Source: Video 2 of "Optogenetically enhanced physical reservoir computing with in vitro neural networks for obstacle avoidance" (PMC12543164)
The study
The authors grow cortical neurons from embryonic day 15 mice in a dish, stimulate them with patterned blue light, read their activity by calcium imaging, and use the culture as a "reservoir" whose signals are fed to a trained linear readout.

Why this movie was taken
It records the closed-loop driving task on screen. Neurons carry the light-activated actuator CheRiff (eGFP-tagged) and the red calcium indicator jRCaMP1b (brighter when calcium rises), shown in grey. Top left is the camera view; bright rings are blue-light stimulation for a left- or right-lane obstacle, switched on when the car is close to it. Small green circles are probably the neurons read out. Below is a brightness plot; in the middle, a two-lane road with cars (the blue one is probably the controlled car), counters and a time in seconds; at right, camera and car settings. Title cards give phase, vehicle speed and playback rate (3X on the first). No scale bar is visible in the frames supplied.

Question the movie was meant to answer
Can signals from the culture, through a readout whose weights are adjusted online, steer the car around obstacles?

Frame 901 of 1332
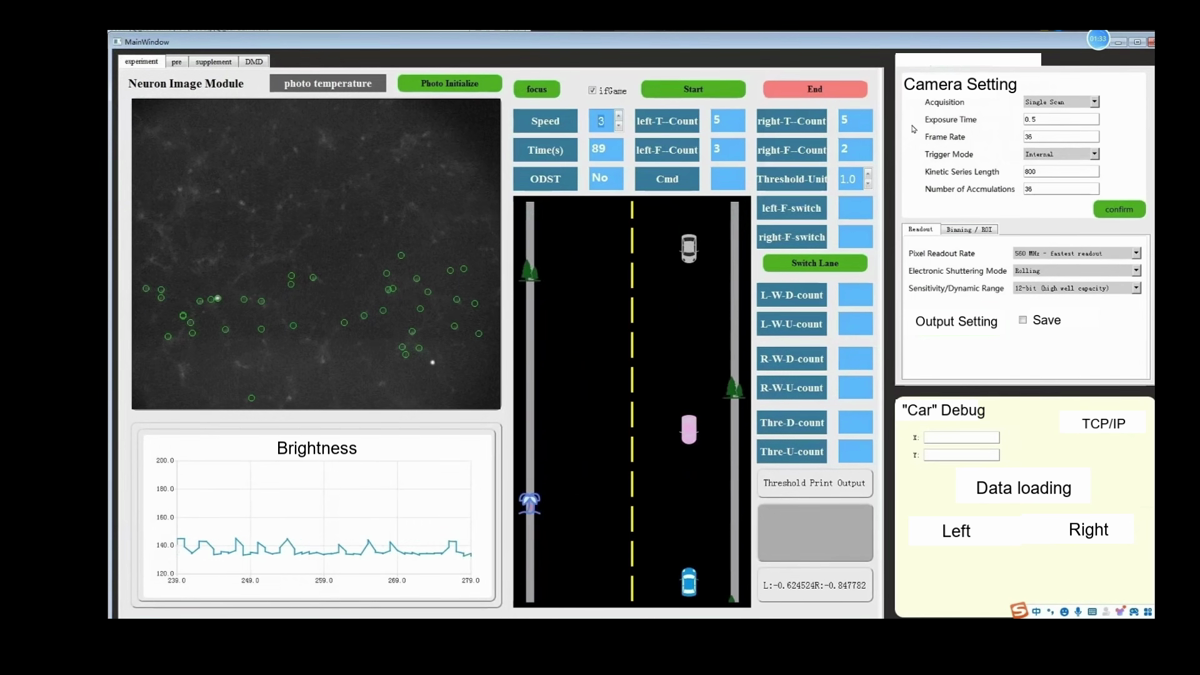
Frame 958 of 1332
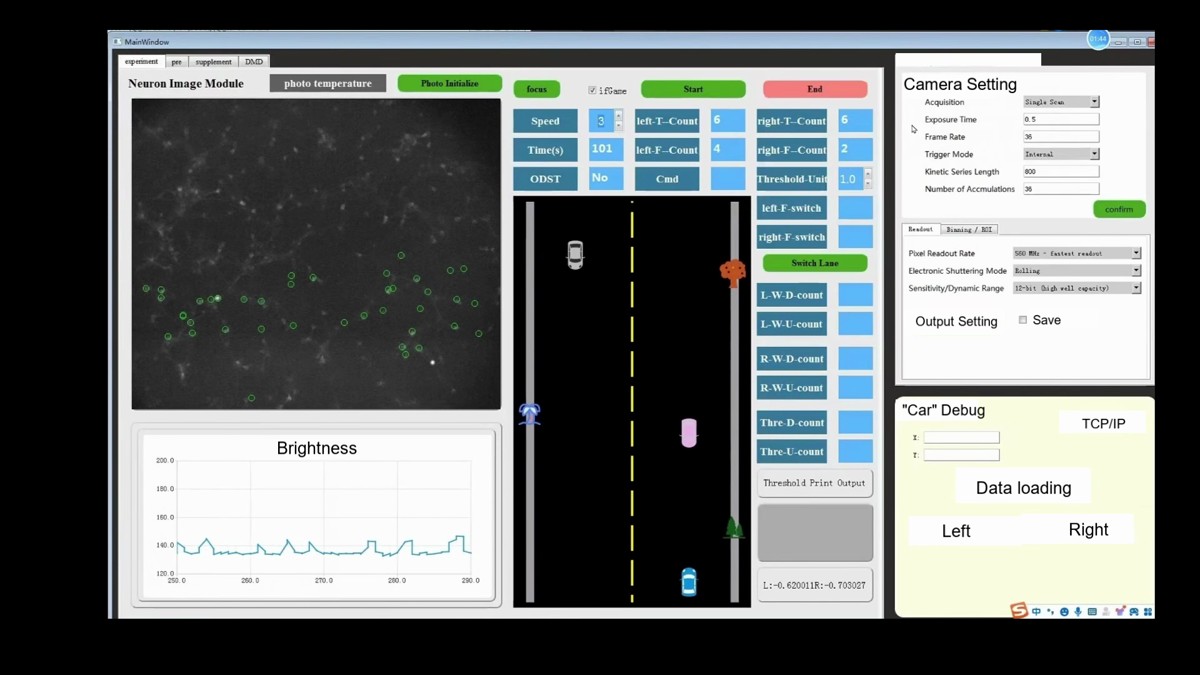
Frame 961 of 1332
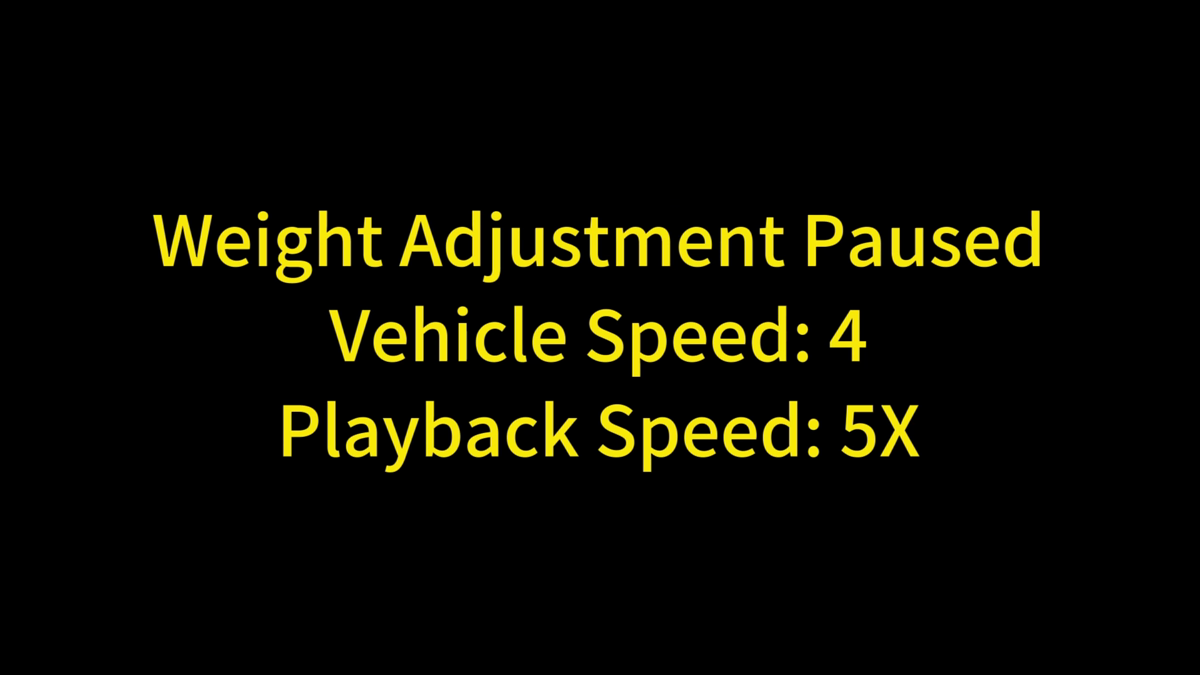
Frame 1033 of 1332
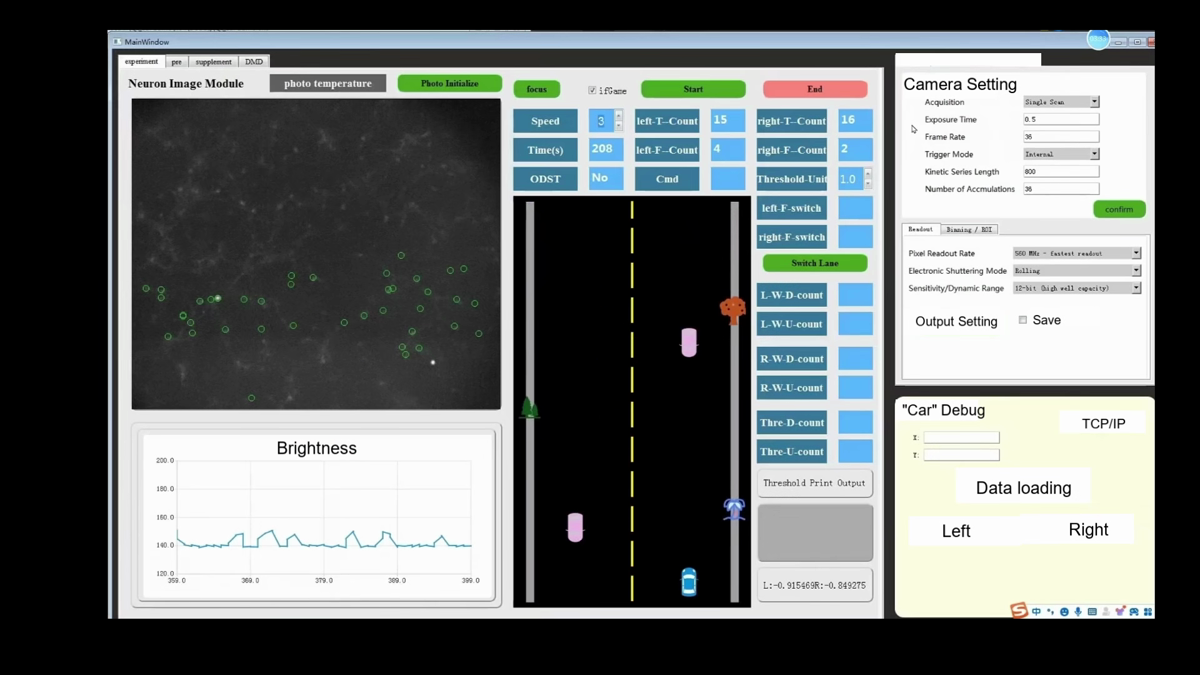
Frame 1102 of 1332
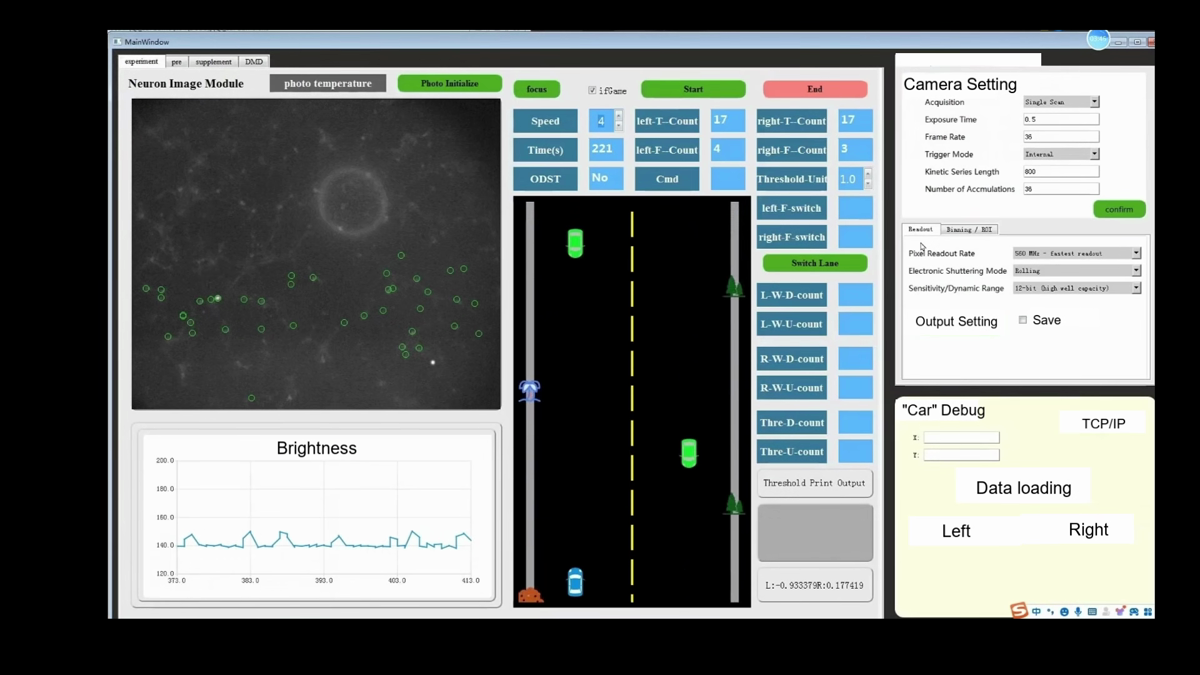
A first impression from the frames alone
L returns to rest while the circled neurons are still loaded with calcium. Seen: in the burst trial the circled cells roughly double their contrast, and L reaches 0.25 with left light on. L then falls to -0.65 while those cells keep about 80% of their rise. In ordinary trials L or R also falls within about 1 s of light-off, although left-territory neurons stay brighter for 2–3 s. Inference: a linear readout of calcium level in these cells should have stayed displaced after the burst. The output behaves as if it follows the blue light, a baseline-subtracted or differentiated signal, or a weight vector that cancels common activity. The last option is biologically interesting, because positive and negative weights could make a readout immune to a whole-network burst. Scattered light is the simpler rival.

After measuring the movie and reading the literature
Steering signal tracks blue light, not cell calcium
In one movie of a neuron culture said to steer a virtual car, the steering signal fell within about a second of the light going off although the readout neurons were still bright from a network burst (one event), and faint light spill between the cells accounts for the signal better than the cells' calcium does, though no control without neurons or spikes exists to prove it.

What is missing comes first. Whether neurons or light drive the steering output needs a spike block, cells without the light-gated channel, or the saved weights; none is available. There is one burst with a light-off, it falls while weights were still being tuned, and no burst occurs under fixed weights. The cause below is inferred.

Seen: at frames 943-958 a left-ring pulse coincides with a network burst. Left circled cells go from about 5 to 16 grey levels of contrast and are still at 13.6 and 11.7 in the last two frames. L is 0.22 in the first dark frame, then -0.65 and -0.62. R stays within about 1.6 SD of rest although its cells brightened. Debris is constant. In 22 of 22 listed fine-tuning and fixed-weight pulses the output is at or below -0.5 by the second dark frame; early in training L lingered longer. The observation stands.

What carries the lane signal? With ordinary light, circled contrast does not rise on average, and only 2 of 38 (left light) and 1 of 38 (right light) circles rise at t>2. The gaps between cells brighten on the lit side. The measure does see calcium: cells inside the left ring stay brighter for about 3 s over 12 pulses. Cell-free annuli predict both outputs in the learning phase (R2 about 0.6) better than circled cells. Re-running the learning rule on annuli separates lit from unlit frames (AUC 0.98-1.00); cell contrast alone is near chance with fixed weights. I infer light spill, about 65%.

Against this: pixel-matched patches beat the circles for L, but for R the advantage disappears at stronger regularisation. Fixed-phase L is poorly fitted by cell-free signals (R2 about 0.26). Left contrast is above chance in late learning (AUC 0.78-0.80). A small calcium rise in a few cells could be hidden by haze and compression. Peripheral cells do respond in Video 1.

Burst-cancelling weights remain possible in addition. The movie opens on another burst tail with the same pattern (r=0.90), during training. Simulated L then resists the later burst, but separates light poorly, and simulated R does not resist it. Fig 6 has weights of both signs. Cancelling does not explain the light-locked signal.

The paper reports neither the burst trial nor a spill control, and says distant neurons do not change during stimulation. Fig 8 was read by caption only. Nearest known: light spill into calcium imaging (PMC6066578); bursts impair electrical decoding in cultures (PMC4337383). New is only its probable role in this readout.

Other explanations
1. Mixed-sign weights cancel the stereotyped burst while light spill carries the lane signal: an addition to the best explanation, about 50%. For: burst pattern repeats across 38 circles (r=0.90, two events); training began on the first burst's decay; simulated circled-raw L trained through it stays at -0.35 to -0.29 after light-off, against 3.0 to 1.8 without it; Fig 6 has weights of both signs. Against: that simulation separates light poorly (AUC 0.67 late learning) and, when updating stops at 937, overshoots to -1.29; simulated R is not burst-immune (0.26, 0.40, 0.74, 0.02). One culture, weights unavailable.
2. Burst cancelled AND genuine evoked calcium in the circled cells carries the lane signal (intended mechanism, and the first reader's preferred reading): about 18%. For: the against-list above, Video 1. Against: the missing contrast rise; contrast-only simulation near chance with fixed weights.
3. Baseline-subtracted, differentiated or spike-inferred calcium: about 10%. For: Methods call r(t) 'firing rate'. Against: derivative of mean circled contrast has R2 -0.01 to -0.05, and R does not react at burst onset. Per-cell derivatives and events faster than 0.56 s were not tested.
4. Online weight updates alone forced L down: about 5%. For: the frames are in fine-tuning. Against: the same fast fall under fixed weights (without a burst); no R error at burst onset.
5. Stale display or scaling: under 2%. Stale by about one sample at most; debris constant.

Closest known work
Nearest: PMC6066578 (opened, passages): measures optical crosstalk of the stimulation LED into calcium imaging, with no-indicator controls. Same class of artefact; it has no trained readout. Left as new here: only that such spill probably feeds this particular culture readout.
PMC12543164 (source, opened): same movie; does not report the burst trial or test spill.
PMC6041400 (opened, one passage): same channel and indicator; says their spectra avoid optical cross-talk. The passage does not address stray light in a readout.
PMC4337383 (opened, passages): optically stimulated cortical cultures on electrodes; network bursts impair stimulus decoding. Opposite outcome to this one burst, with electrical recording.
Not opened (search listing only): PMC6466639, crosstalk-free all-optical readout; PMC3520178, culture-controlled robot with electrodes.

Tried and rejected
Display autoscaling (debris constant). Wrong crop for the printed values, corrected in a check. Mean circled contrast and its derivative as predictors (R2 about 0). Pixel number as the reason annuli win: partly true (L 0.62 to 0.45), and for R the remaining advantage vanishes at stronger ridge. Burst under fixed weights: none found. Frame 1306 is a dark frame: excluded from the a check-23 and a check analyses and from the fixed-phase fits of a check. Video 1 as replication: no readout; 1 and 5 mW circle flashes are visible and a slow peripheral rise follows the 5 mW ones; in the ring section the rise is seen but no lit ring appears in the frames sampled.

